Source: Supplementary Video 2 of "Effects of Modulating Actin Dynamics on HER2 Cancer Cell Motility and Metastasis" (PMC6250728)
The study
The authors treat human HER2-positive cancer cell lines (SKOV3 ovarian and HCC1954 breast) with mycalolide B (Myc B), a marine macrolide known from earlier work to sever and cap actin filaments, and test what it does to the cells in culture and to tumours in mice.

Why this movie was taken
It is part of the live imaging of F-actin during drug treatment. SKOV3 cells stably express LifeAct-GFP (green), a reporter that binds F-actin. They are treated with 50 nM Myc B and filmed on a spinning disk confocal microscope with a 60X objective in a climate-controlled chamber. A separate movie shows cells in the vehicle, 1% DMSO. This is a single green-channel view. The printed clock runs from 12 to 132 min over 13 frames, about 10 min apart if evenly spaced; it is not stated whether the clock's zero is the moment of drug addition. There is no scale bar in the frames.

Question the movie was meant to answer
Does the F-actin in these cells change during Myc B treatment, and if so where in the cell and how fast?

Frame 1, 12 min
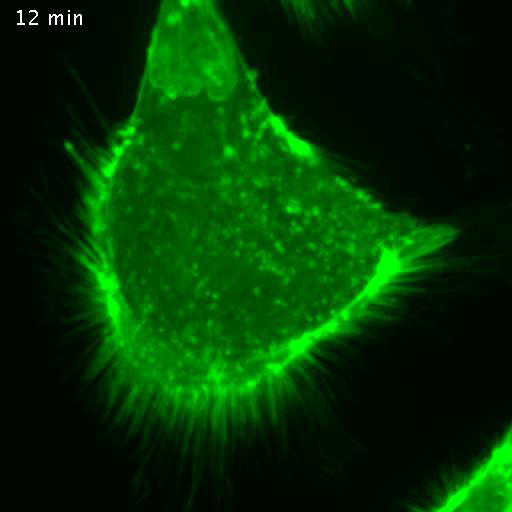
This SKOV3 cell keeps its shape with an actin skeleton that is constantly rebuilt: monomers add at filament barbed ends, older filaments disassemble, and myosin II pulls on bundled filaments anchored at adhesions. LifeAct-GFP reports where F-actin is concentrated, although the probe also leaves a diffuse background from its unbound pool. Myc B, from earlier work, severs filaments, caps their barbed ends and sequesters monomers, so it should both break existing structures and block regrowth. The experiment asks which of the cell's actin arrays give way, and in what order.

At 12 min the cell still has an organised cortex. F-actin is densest in thick bundles along the margins, and the smooth edge running to the pointed corner suggests a cable under tension. Dozens of fine actin-filled processes radiate from the rounded edge and flanks; they could be filopodia or retraction fibres left by an edge that has pulled back, which one frame cannot separate. The interior carries scattered puncta, perhaps endocytic or small adhesive actin patches, and few long stress fibres. The lobed body in the narrow end is probably the nucleus. Because drug addition is not tied to the clock, this may not be an untreated baseline, and the sparse stress fibres could already be an early effect.

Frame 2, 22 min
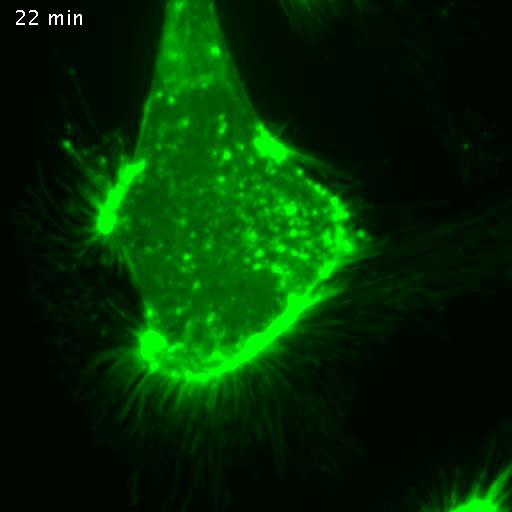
The cell is pulling inward while its cortical F-actin gathers into fewer, denser masses. The pointed corner has withdrawn, and long faint fibres now trail across the ground it held. Along the opposite flank, the fringe of bundles has condensed into a short thick bar and a separate node, joined by a thin, inward-bowed margin with little F-actin. The band along the lower edge has thickened, and interior puncta near the withdrawn corner are coarser and brighter.

Total F-actin loss is not what this looks like. Severing probably cuts the cortex into poorly connected pieces, which myosin II then pulls into clumps, while capping would prevent the edge from re-extending. Contraction alone could also concentrate actin, but the neighbouring cell's edge pulls back too, so the response isn't unique to this cell.

The earlier ambiguity now leans toward retraction fibres: a bright-tipped process stays put as the margin recedes, suggesting its tip is still attached.

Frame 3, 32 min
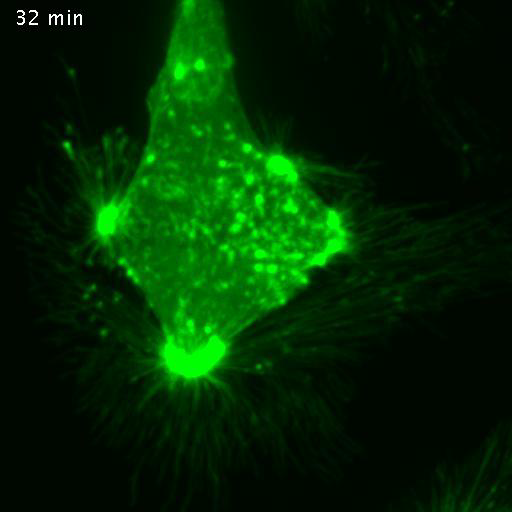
The cell's continuous cortical cables are collapsing into a few compact F-actin foci. The long lower band and the separate node beside it have drawn together into one dense crescent. The bar on the opposite flank has shortened toward its lower end, which barely moved and is probably still held by adhesions. Margins between foci are now straight or inward-bowed with little F-actin, so the cell looks stretched between a few anchored corners.

This fits a severed network gathered by residual myosin II, with capping preventing a new cortex from forming behind it, although contraction wasn't measured. Interior puncta are coarser and more widespread, so the inner actin is probably aggregating too. Small bulges on the narrow end may be blebs where the cortex has weakened.

Fibres persist on the ground the lower edge left, strengthening the retraction-fibre reading. The neighbour has also withdrawn, leaving only fibres in view.

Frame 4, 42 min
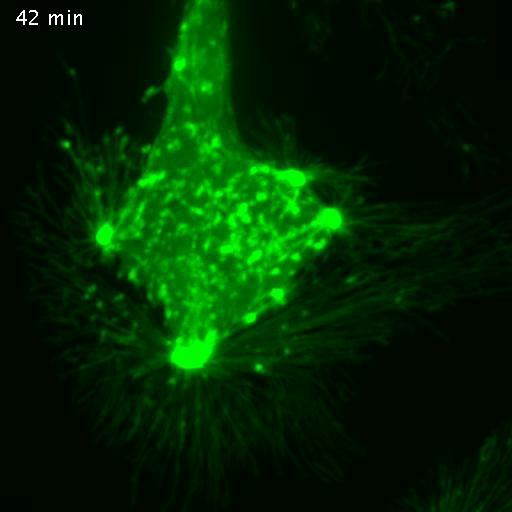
The breakdown has now reached the whole interior, as F-actin gathers into coarse clumps and short rods. Clumps were already dense beside the withdrawn corner at 32 min and change little there; the new ones are toward the opposite flank, where the area they cover nearly doubles. Short streaks run into the lower focus and the corner focus. In cytochalasin B-treated fibroblasts, patches of actin have their barbed ends turned toward a myosin II core (PMC4847871), so residual myosin pulling could gather clumps here too. A focal shift could exaggerate the interior change.

At the margin, the two-part band at the withdrawn corner has rounded into one compact node, leaving separate clumps along the edge below it, and the crescent has tightened. The lower focus hardly moves; the other foci shift by up to about a tenth of the body's width as they round up. Adhesions probably still hold the corners while the actin between them fails.

The neck has narrowed, and one earlier bulge is now a thin, bright-tipped stalk beside it. This suggests membrane left behind by a shrinking edge and weakens my bleb reading. Retraction fibres persist, so severing does not clear all F-actin evenly.

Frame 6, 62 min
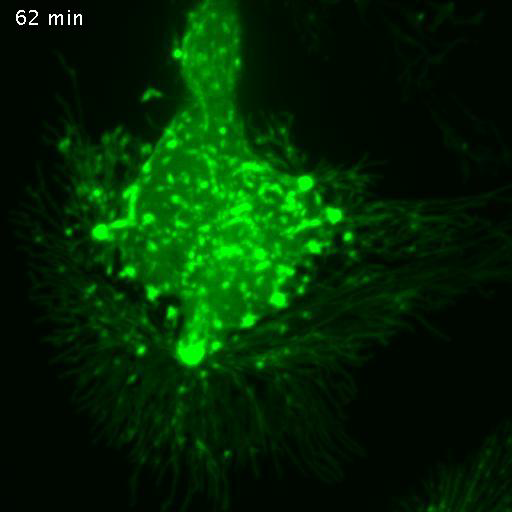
The cell's retreat stalls while its network keeps losing continuity, which suggests that the pull on its edges has weakened. Between 42 and 62 min the spread body hardly changes in area, after losing almost half of it between 12 and 42 min. At 42 min the retraction fibres ran straight into the foci, but many are now wavy and beaded, and those near the lower focus are less aligned. Tension along them has probably relaxed, perhaps because actin inside them or in the foci has been cut. Their LifeAct signal has not fallen, so the beads need not mean filament loss; swelling or pearling of slack membrane could also make them.

The foci have become smaller and rounder while staying near their corners. The lower crescent is now a compact ball joined to the cell by a narrow, streaked stalk, and a thick, bent F-actin cable tethers the node on the opposite flank. Adhesions probably still hold these points. Smaller foci could mean tighter packing or net filament loss; brightness near saturation hides which.

Interior F-actin forms more distinct clumps and curved rods, but covers about as much of the body as before. The neck has pinched at its base and swollen above, perhaps because its cortex is uneven. The stalk beside it is now isolated, supporting the left-behind-membrane reading.

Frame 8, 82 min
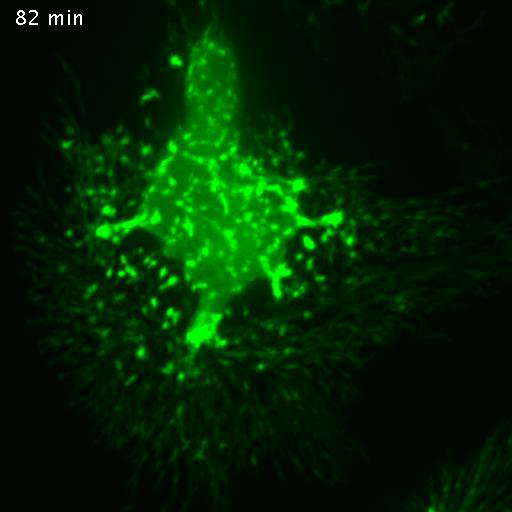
The cell body is now shrinking away from its own anchors, leaving pieces of its actin network on the substrate. After the pause to 62 min its area falls by about a quarter. The flanks between foci withdraw, first beside the opposite-flank node, then more widely, until the body hangs on a few F-actin-rich arms. Marginal clumps become isolated islands on the vacated ground, possibly old adhesion sites where severed actin stays attached after its link to the body fails. In cytochalasin B-treated fibroblasts, most actin patches carry adhesion proteins such as vinculin and paxillin (PMC4847871), but none is labelled here.

The anchors are not equally strong. The two side foci barely move, but the lower ball has turned ragged and shifted inward with a faint strand behind it, so its attachment is probably slipping. The narrow end has also withdrawn, bringing its tip into view.

Interior clumps thin out only toward the body's lower end; elsewhere they cover about as much as before. The haze between them is only slightly brighter, which could be LifeAct freed from lost filaments or simply a thicker, contracting body. Retraction fibres have dimmed and broken into short segments, strengthening the case that their F-actin is being cut or lost.

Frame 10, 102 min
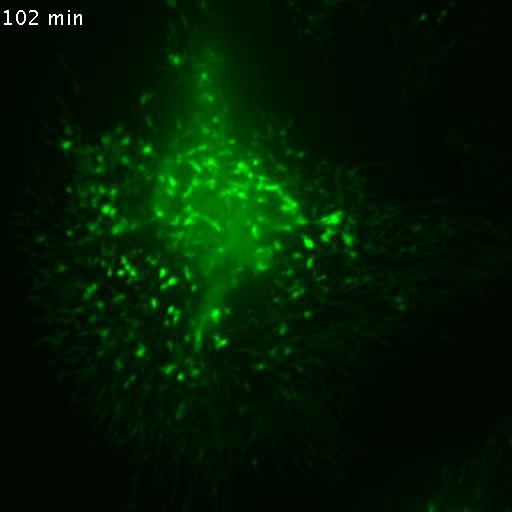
The cell's large F-actin foci are now breaking up in place, and its body is probably lifting off the substrate. The lower ball fragments first, leaving a few clumps beside a smooth, hazy tail; the arm and node on the opposite flank also break into pieces, then fade to a faint streak. The forked focus on the lower flank is still intact at 92 min and goes later. The node at the withdrawn corner survives, but its link to the body thins to almost nothing. Myosin gathering alone would not disperse these masses, so net filament loss now probably outweighs packing, helped by severing and blocked regrowth.

The body and narrow end blur while islands on the vacated ground stay sharp and in place, which fits a rounding cell rising out of focus. The haze itself dims by about a fifth, so lost filaments do not show up as a brighter diffuse pool in this plane. Retraction fibres fade in this cell and in its neighbour at once, so a focal change may also exaggerate F-actin loss. Bleaching is a weaker explanation, since a vehicle-treated cell filmed separately kept about nine tenths of its signal over 90 min, if the illumination was the same. Short rods persist in the upper body, so disassembly is incomplete.

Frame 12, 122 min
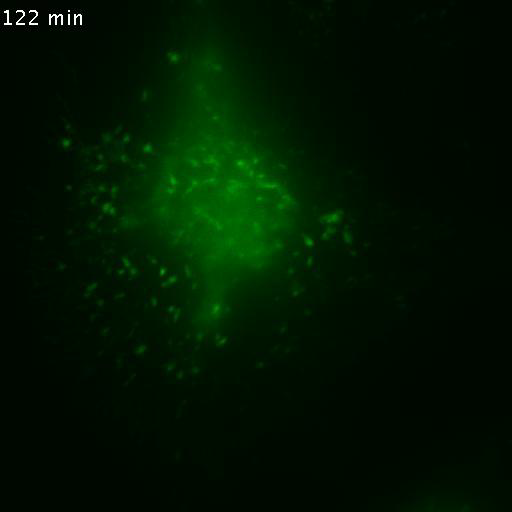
The collapse has nearly run its course: the cell is no longer gathering actin, only holding static remnants of it. The rods in the upper body, including the bent chain along its flank, and the islands on the vacated ground keep nearly the same places and shapes, only fainter. Myosin therefore probably has no connected network left to pull on, and the cell builds no visible new cortex or protrusions. Severed, capped filaments with little turnover would behave this way.

The body is now a smooth haze that still tapers into the narrow end and a blurred lower stub, so some attachment or stiffness probably remains. The node at the withdrawn corner stays in place, but its link to the body is no longer visible. On the opposite flank only a faint trace of the old arm is left.

Retraction fibres nearly vanish, in this cell and its neighbour, but mostly by 112 min, with little change afterwards. Islands lose about two thirds of their contrast from 102 min while the body's haze loses about a fifth, so a focal shift probably contributes, and bleaching alone fits poorly. I would not read this abrupt drop as a burst of disassembly.

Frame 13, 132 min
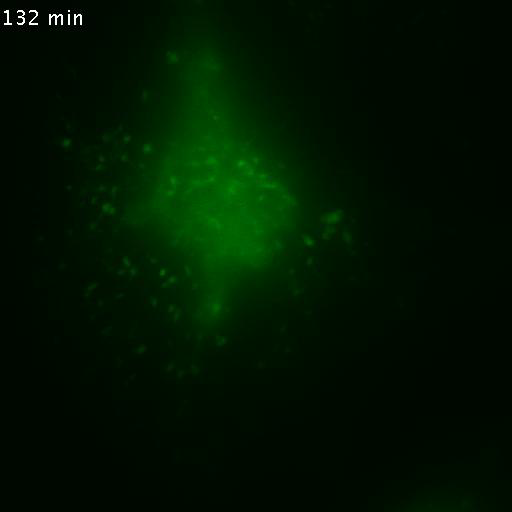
The cell has settled into a collapsed state, with no sign of rebuilding its actin by the end of the movie. The surviving rods in the upper body, the node at the withdrawn corner and the islands on the vacated ground stay where they were. No new cortex or protrusion appears, as expected if barbed ends stay capped and monomers stay sequestered. The remnants do fade: the mid-body rod is reduced to a faint stub and the smallest islands drop out, while the body's haze holds its brightness. Slow filament loss, with LifeAct returning to the diffuse pool, would do this, but so would continued drift out of focus, since inner rods and outer islands dim together.

Overall, marginal bundles gathered into foci within tens of minutes while interior clumps were already coarsening beside the withdrawn corner. The rest of the interior followed, then the retraction fibres, and last the foci themselves. A vehicle-treated cell filmed separately narrows a little and re-expands, keeping a continuous cortex and its fringe to 137 min, which supports a Myc B effect. That comparison is one cell against another, and the movie doesn't show whether the treated cell is dying.

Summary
An adherent SKOV3 cell holds its shape through a connected actin cortex, pulled by myosin II, anchored at adhesions and renewed by polymerisation. In Myc B this cell lost that continuity in overlapping stages. At 12 min LifeAct-GFP marked thick marginal bundles and a fringe of fine processes. By 32 min the cortex had gathered into a few dense foci, the margin had pulled in between anchored corners, and the spread area had fallen by about 40%. Interior F-actin was coarsening beside the withdrawn corner by 22 min and formed clumps and rods across the body by 42 to 52 min. From 42 to 62 min the retreat paused while retraction fibres turned wavy and beaded. By 82 min the body was shrinking away from its anchors, leaving actin islands on the vacated ground. Most large foci had broken up by 102 min, though the node at the withdrawn corner persisted, and from 122 to 132 min only fading remnants remained, with no new cortex or protrusions. Severing, capping and residual myosin pulling probably explain this order: gathering first, net filament loss later. Myosin activity and adhesions were not labelled.

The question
The movie answers this partly. F-actin clearly reorganises during treatment: marginal bundles become compact foci between 12 and 32 min, interior clumping starts in the same period and spreads by about 50 min, retraction fibres have changed by 62 min, and most foci fragment by 102 min. Where it changes, and in what order, is well supported in this one cell, and the neighbour's edge also withdraws. How much F-actin is lost is uncertain: near-saturated foci hide early losses, defocus probably exaggerates the dimming at 102 to 132 min, and LifeAct itself slowed latrunculin-induced disassembly in other work (PMC6397297). Bleaching is probably minor, because the vehicle cell lost only about a tenth of its signal over 90 min, if imaged alike. Delay after drug addition can't be given, because the clock's zero is undefined. The vehicle cell kept its cortex and fringe, narrowing by under a fifth and then re-expanding, which supports attribution to Myc B, but more cells are needed. In the paper's 25 nM movie a cell also shrinks and clumps its actin, then re-spreads within the 6 h recording, so this cell's failure to rebuild by 132 min need not be permanent.

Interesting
First, cortical actin concentrates before it disperses. Myosin may be compacting severed pieces until filament loss wins; actin patches in cytochalasin B-treated fibroblasts have a myosin II core (PMC4847871). I am confident of the sequence, only moderately of the mechanism. Pretreatment with a light-stable blebbistatin derivative, with labelled myosin light chain, should prevent or slow the foci.

Second, actin islands stay on vacated ground from about 82 to 132 min. They could be old adhesions, as most cytochalasin B patches contain adhesion proteins (PMC4847871), or actin trapped in membrane left by the retreating edge. Their fixed position is clear, their identity a guess. Paxillin or vinculin imaging with a membrane dye would separate these, and photobleaching would show whether their actin still turns over.

Third, interior F-actin forms curved rods by 62 min, and some outlast most large foci. They may be bundles that resist severing or slow-turnover aggregates. Cofilin-saturated rods seem less likely, since LifeAct and cofilin compete for the same site on F-actin (PMC7717565). The rods are clear at 62 and 102 min, but I am unsure what they are. Phalloidin and cofilin staining, electron microscopy and drug washout would help.

